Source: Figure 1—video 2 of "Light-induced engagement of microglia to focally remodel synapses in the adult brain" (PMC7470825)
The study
The authors use a two-photon laser to make a tiny injury at or beside single synaptic structures in the retrosplenial cortex of living, anaesthetised adult mice, and film microglia and neurons to study how they interact.

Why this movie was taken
It is the example of one of three injury types, named on the opening title card: "Near-Spine-PD" (PD = photodamage). The laser is scanned along a line of about 1 µm, about 0.5 µm from a chosen spine, to avoid hitting the spine directly. The other types target a spine itself or a spot near an axonal bouton. Male Cx3cr1-Cre/tdTomato x Thy1-EGFP mice: green is EGFP in a subset of cortical pyramidal neurons (here a dendrite), red is tdTomato in microglia (processes), yellow is red-green overlap, read as apparent contact. An orange line marks the laser target. Single view; the printed clock is in minutes: 0' is before damage, 10' to 120' after, one image every 10 min. No scale is given for the movie.

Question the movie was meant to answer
What, if anything, changes in the dendrite, its spines and the microglial signal during the two hours after laser damage beside a spine?

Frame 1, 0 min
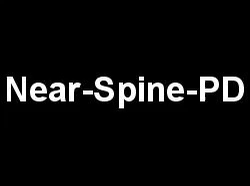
The system is a pyramidal-cell dendrite and its microglial neighbours in living retrosplenial cortex. Dendritic spines hold most of the neuron's excitatory synapses, each head joined to the shaft by a thin neck and held in shape by actin. EGFP fills the cytoplasm, so it reports the form of shaft and spines but not whether a synapse works. Microglia, filled with tdTomato, keep fine processes moving through the tissue; in other work, these touch synapses briefly and converge within minutes on laser injuries, drawn by ATP and ADP acting on P2Y12 receptors.

The experiment asks how this partnership handles damage about 0.5 µm from a spine. Because the beam is meant to miss the spine, any loss of it would probably come from spreading injury, such as reactive oxygen or calcium overload, or from what microglia do on arrival. Overlap of EGFP and tdTomato can suggest contact, but light microscopy cannot prove that membranes touch, and ten-minute sampling will miss brief visits.

The tissue's state cannot be read yet: this frame is only the title card, "Near-Spine-PD", with no dendrite or microglia in view. The printed 0' image will have to supply the pre-injury baseline.

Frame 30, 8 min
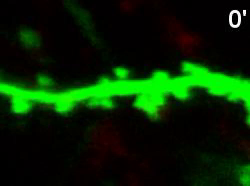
The printed clock reads 0', so this is the uninjured baseline, and the dendrite looks healthy. Its shaft runs continuously without the beading that calcium overload or swelling would cause. About ten spines project from both sides, many of them stubby or with necks too short to resolve. Midway along, a large protrusion tapers away from the shaft; it may be one spine or several packed together. This density fits a pyramidal dendrite receiving many excitatory inputs.

Microglia are sparse here: tdTomato is faint and diffuse on both sides of the dendrite, probably from thin or out-of-plane processes. A weak trace lies beside the tip of the large protrusion, but there is no clear overlap, so this is at most proximity. The EGFP is saturated in the shaft, which could hide weak tdTomato there and small losses of EGFP.

The target line is not shown yet, so the spine at risk cannot be identified. Later spine loss or microglial gathering can be judged against this state, though one image cannot show normal turnover.

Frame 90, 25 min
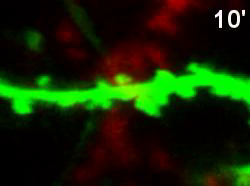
Microglia have reached the injury within the first ten printed minutes. The laser line was placed just beyond the small-headed spine near the middle of the dendrite, and tdTomato processes now fill that once nearly empty spot. Signal also extends toward it from the opposite side of the dendrite, and brighter processes have appeared farther out, as expected if several branches converge. This fits ATP/ADP chemotaxis through P2Y12, though purines are not measured here. Autofluorescence from the burn could add some signal, but not easily this branched spread.

The overlap covers the near spine's head and the adjoining shaft, so the processes apparently contact or wrap both; one lying above or below would look the same.

The dendrite survived the damage but bowed. The near spine and the shaft beneath it have moved away from the laser line, by about 0.2 µm if that line is 1 µm long, while the arms on either side stayed nearly in place. Local swelling of injured tissue, or the arriving processes, could push it; tilt is also possible. The shaft is continuous and unbeaded, and the near spine persists. A spine farther along, on the opposite side, is now only a low bump; it may have retracted or tilted out of focus.

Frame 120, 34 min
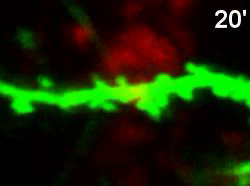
Microglia are consolidating on the injured side of the dendrite. Between 10' and 20' the loose tdTomato signal there has become a broader, brighter mass, nearly doubling in total. One bright process farther out has faded, along with some signal on the opposite side, but another on the other flank has strengthened into a compact spot. Branches are therefore probably still packing in around the lesion while others arrive or shift focus. The extension is probably actin-driven and sustained by continuing purine signals, including ATP released by astrocytes, but none of this is measured here.

The near spine survives, but its head looks smaller and rounder, on a short stalk joined to the shaft. It may be shrinking or may simply have tilted. It also shows less overlap, whereas overlap on the adjoining shaft is stronger and has shifted toward the large protrusion. Apparent microglial contact therefore seems to be changing position rather than locked on this spine. The shaft beside the lesion stays bowed slightly away from it but is still unbeaded, so the injury has not visibly spread along the dendrite.

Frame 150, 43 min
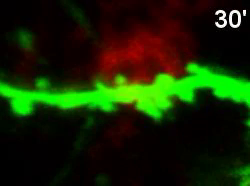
Microglia are holding their position at the lesion and spreading their apparent contact along the dendrite. Between 20' and 30' the tdTomato mass stays on the injured side, while the isolated bright process farther out has faded, as has much of the signal across the dendrite. The recruitment phase therefore seems to be giving way to local rearrangement. The mass now arches around a dimmer pocket near the shaft, perhaps processes encircling the burn, though a gap between branches would look the same.

Overlap on the shaft has become weaker at its former peak but broader, reaching the large protrusion and the rounded spine opposite it. Processes are probably sliding along the surface, or lying above or below it.

The near spine persists as a round head, now barely joined to the shaft by visible EGFP. Its neck may have thinned below resolution or tilted; detachment cannot be concluded. The large protrusion now shows two lobes, supporting the earlier idea of packed spines. The shaft remains unbeaded.

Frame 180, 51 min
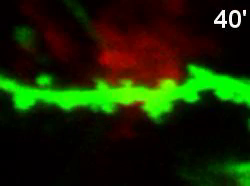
Microglia reach their fullest engagement so far, although growth of the tdTomato mass is now slow. Between 30' and 40' the arch loses its shape: the dimmer pocket beside the shaft largely fills, and a bright clump forms on one flank. This weakens the idea of a stable ring around the burn. A separate elongated process reappears farther out, so branches are probably still extending and retracting, although a small focal change could also reveal it. Across the dendrite, faint signal now abuts the shaft.

Apparent contact moves along the dendrite. It is now strongest on the rounded spine opposite the large protrusion, where the far flank of the mass meets the dendrite, while overlap on the shaft beside the near spine has eased.

The near spine persists as a short, broad stub visibly continuous with the shaft. This argues against the detachment considered at 30' and favours tilt or an unresolved neck, but the spine may also have shortened. Distant spines change in sharpness too, so focus probably contributes. The middle of the dendrite now bows farthest from the lesion, roughly 0.3 µm from its starting position if the laser line is 1 µm. Pressure from the gathered processes could do this, as could tissue swelling. The shaft remains unbeaded.

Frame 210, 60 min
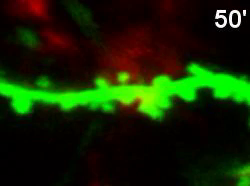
Microglia are beginning to loosen their hold on the lesion. Between 40' and 50' the tdTomato mass on the injured side thins and its bright clump fades, while one process farther from the dendrite brightens. That rules out general loss of tdTomato signal and suggests branches are withdrawing, probably as the purine signal falls. A change in focal depth could contribute, since a distant spine also dims.

Apparent contact is narrowing rather than ending. Overlap fades from the rounded spine opposite the large protrusion and concentrates at that protrusion's base, with tdTomato filling the notch beside it. A process may be lodged there, or pass just above or below.

The near spine again shows a distinct round head with a barely visible neck, as at 30'. Its return from the stub seen at 40' weakens the case for lasting shortening and favours tilt, focus or reversible shape change. Between it and the rounded spine, where the shaft had been bare, a very faint protrusion is just visible; it is too weak to call new growth yet. The dendrite's bow away from the lesion begins to relax, and the shaft remains continuous and unbeaded.

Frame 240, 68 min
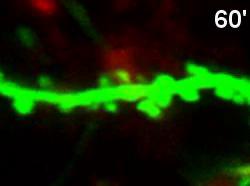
Microglia have pulled back from most of the dendrite but kept a foothold at the near spine. Between 50' and 60' the broad tdTomato mass shrinks to a compact patch just beyond that spine's head, and overlap leaves the large protrusion, whose notch is now clear. This weakens the idea of a process lodged there. Processes farther out also fade, apart from one bright segment, so retraction or a focal shift is likelier than simple outward movement from the lesion.

Apparent contact persists at the near spine's head while it falls on the shaft and elsewhere. The head has elongated and its neck is visible again, leaning to one side. Contact could be deforming it, but tilt or the spine's own actin could do the same.

The dendrite now shows a small, distinct protrusion between the near spine and the rounded spine, where the shaft was bare at baseline. It had been only a trace at 50', so it may be a new filopodium-like outgrowth, although entry into focus remains possible. It is not the older low spine on the near spine's other side, which dims here. A low bump across the shaft flattens as the dendrite's bow relaxes further. The shaft stays unbeaded.

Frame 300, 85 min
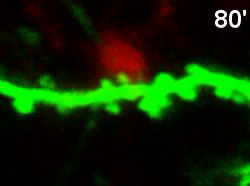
Microglia have re-engaged the lesion. The tdTomato signal beside the near spine was diffuse at 70', then by 80' formed a bright, compact bulb wider than the dendritic shaft. The withdrawal I inferred at 50' and 60' was therefore not a lasting disengagement. The bulb is probably a swollen process ending, or several branches packed together. In other work, extracellular ATP makes microglial processes extend with bulbous tips through P2Y12 [PMC7769883], but no purine or uptake is visible here. A thicker part of the cell moving into focus could look similar, although the dendrite stays sharp and distant tdTomato stays weak.

The bulb abuts the near spine's head, while overlap on the shaft falls further. The small protrusion between the near spine and the rounded spine is shorter and fainter at 70', then by 80' is a thin filament of roughly 0.8 µm (if the laser line is 1 µm) running along the bulb's edge. A filopodium extending toward a microglial process would look like this; in cultured hippocampal slices microglial contact can precede such outgrowth [PMC5964317]. Out-of-focus light and one example leave this a guess. The near spine's head was round and bright at 70' and is now smaller and dimmer, so it may be shrinking or partly covered. Elsewhere, the large protrusion's lobes have merged optically, and the shaft remains unbeaded.

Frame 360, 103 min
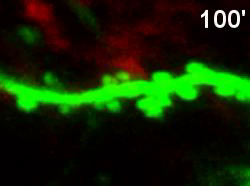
Microglia are releasing the lesion again, in two steps. The tdTomato bulb loosens slightly by 90', then collapses by 100' to a small wedge beside the near spine, with faint signal spread behind it and a brighter process reappearing farther out. This fits a swollen ending dispersing into finer branches, probably as the injury cue wanes, so the bulb was a transient state. A focal shift may contribute, since several spines change sharpness at 100'.

The thin protrusion between the near spine and the rounded spine goes as the bulb goes: it is low and blurred at 90' and no longer distinct at 100'. Visible from about 50' to 90' and absent at baseline, it behaves like a transient filopodium, though retraction and loss of focus cannot be separated.

The near spine outlasts this second engagement: its head is rounder and brighter at 90' and still present at 100'. The dimming at 80' was therefore not lasting shrinkage, and the bulb did not visibly remove the spine. Overlap eases on this head and the shaft but does not disappear. The low neighbour on its other side, there since baseline, now shows a rounder head, by growth or tilt. The shaft remains unbeaded.

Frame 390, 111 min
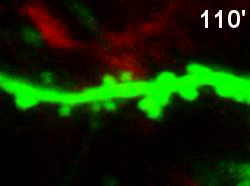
Microglia keep a reduced presence at the lesion while a larger process strengthens nearby. Between 100' and 110' the tdTomato wedge beside the near spine thins but persists, and the process farther out becomes a thick, continuous shaft tapering toward the lesion. Faint strands from this side and another converge on the wedge, as expected if thin branches still link the injury to their parent processes. The larger process may be thickening as retracted branches return their contents, extending again, or simply entering focus.

Apparent contact barely changes: overlap remains strongest on the near spine's head beside the wedge and weaker on its rounded neighbour. Both spines persist, so this continued apparent contact is not accompanied by spine loss.

Across the shaft, small protrusions sharpen while a distant spine on the injured side dims, favouring a slight focal change over coordinated remodelling. One of the sharpened protrusions, with a distinct small head, stands where a spine had sunk to a low bump just after the injury. It is probably the same spine, so that early change was not a loss. The shaft remains continuous and unbeaded.

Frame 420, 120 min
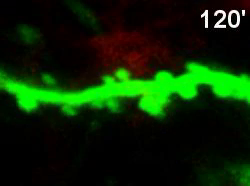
Microglia end the two hours still at the lesion, but loosely. Between 110' and 120' the wedge and its converging strands give way to a broad, dim tdTomato haze just beyond the near spine and its neighbour, probably fine branches spreading out or lying out of focus. The total signal beside the lesion falls only slightly, while signal farther away drops steeply. The thick process there is gone, which weakens the idea that it was thickening with returned contents; rapid movement or passage through the focal plane is likelier, since small spines across the shaft also blur.

Apparent contact is now minimal: the near spine's head is round, bright and almost free of overlap, with only weak overlap at the large protrusion's base. Its neighbour is a lower stub that may have shortened or tilted, but a low protrusion stood there before the injury, so it is not new. The thin protrusion seen between the near and rounded spines in mid-movie has left a bare shaft again.

Over two hours, microglia arrived quickly and engaged in waves, while the near spine survived and the shaft stayed unbeaded. The dendrite's bow away from the lesion has largely relaxed. Synaptic function remains unknown.

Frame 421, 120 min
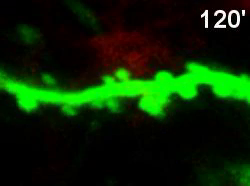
Neither the microglia nor the dendrite changed here: the printed clock still reads 120', and spines, shaft and tdTomato haze all match the previous view. The movie is holding its last image, so this is not added evidence that the tissue has stabilised.

The end state therefore rests on one time point. Microglia had already loosened at 50' to 60' and then gathered again by 80', so the weak overlap now may be a pause between engagements rather than the end of the response. The near spine's survival is better supported because it remained recognisable through repeated apparent contacts, although its shape varied with tilt and focus. The neighbouring stub was there before the injury. The better candidate for new growth is the thin protrusion that came and went between the near and rounded spines, but one example cannot tie it to the injury or to microglia.

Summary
Spines carry most of a pyramidal neuron's excitatory inputs, and microglia keep mobile processes among them. Known work links their rapid attraction to laser damage to ATP and P2Y12 [PMC7769883]; neither is measured here. At 0' the dendrite was intact and microglial signal was sparse. By 10' processes had converged on the lesion, and the tdTomato mass grew until 40'. Apparent contact moved from the near spine and shaft (10' to 20') to the rounded spine at 40' and the large protrusion's base at 50'. By 60' only a compact patch remained beside the near spine. A bright bulb formed by 80', collapsed to a wedge by 100' and became a dim haze by 120'. The near spine persisted and the shaft never beaded. The middle of the dendrite bowed away from the lesion, most at 40', then largely relaxed. A thin protrusion, absent at baseline, stood between the near and rounded spines from about 50' to 90'.

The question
The movie answers this partly. The microglial change is clear: tdTomato gathers at the lesion by 10', peaks at 40', falls by 60' to 70', rises again at 80' to about 60% of the first peak, and loosens by 120'. Burn autofluorescence is an unlikely source, since the study's microglia-depleted Near-Spine example shows no such rise. Overlap moves along the dendrite, but physical contact is unproven. The dendrite changes little in total: its shaft stays continuous, and the near spine survives with shape changes that tilt or focus could explain. An opposite spine that looked lower at 10' has a distinct counterpart at the same place by 110', so no spine loss is shown. The near spine's low neighbour was there at 0' and is not new. The transient thin protrusion is the one candidate for new growth. One example cannot establish cause, and EGFP does not report synaptic function.

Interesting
1. The thin protrusion was tallest, roughly 0.8 µm if the laser line is 1 µm, while the microglial bulb lay beside it at 80', and it was no longer distinct as the bulb collapsed. Microglia may induce brief filopodia. In cultured hippocampal slices they do so mainly from spine heads [PMC5964317]; in mouse somatosensory cortex contact raised filopodia formation at 8 to 10 days of age but not at 26 to 30 [PMC5007295]. I am moderately sure it is real, less that microglia caused it. Volumetric imaging with depleted and undamaged controls would test this.

2. Microglia re-engaged late, forming the bulb at 80' after loosening at 50' to 70', yet overlap with the dendrite stayed far below that at 30' to 40'. The lesion may release a second cue, or different branches may take turns. I am moderately sure of the regathering, less of its cause. Faster volumetric imaging with an ATP sensor and P2Y12 blockade would test this.

3. The dendrite beside the lesion bowed away by about 0.2 to 0.3 µm, following the growth and loss of the first microglial mass, while its arms moved less. Pressure from processes, tissue swelling or tilt could do this. In the depleted example the dendrite near the lesion also shifted by a similar amount, so microglia may not be needed. Confidence in the bow is moderate, in its cause low; three-dimensional tracking in several animals would help.

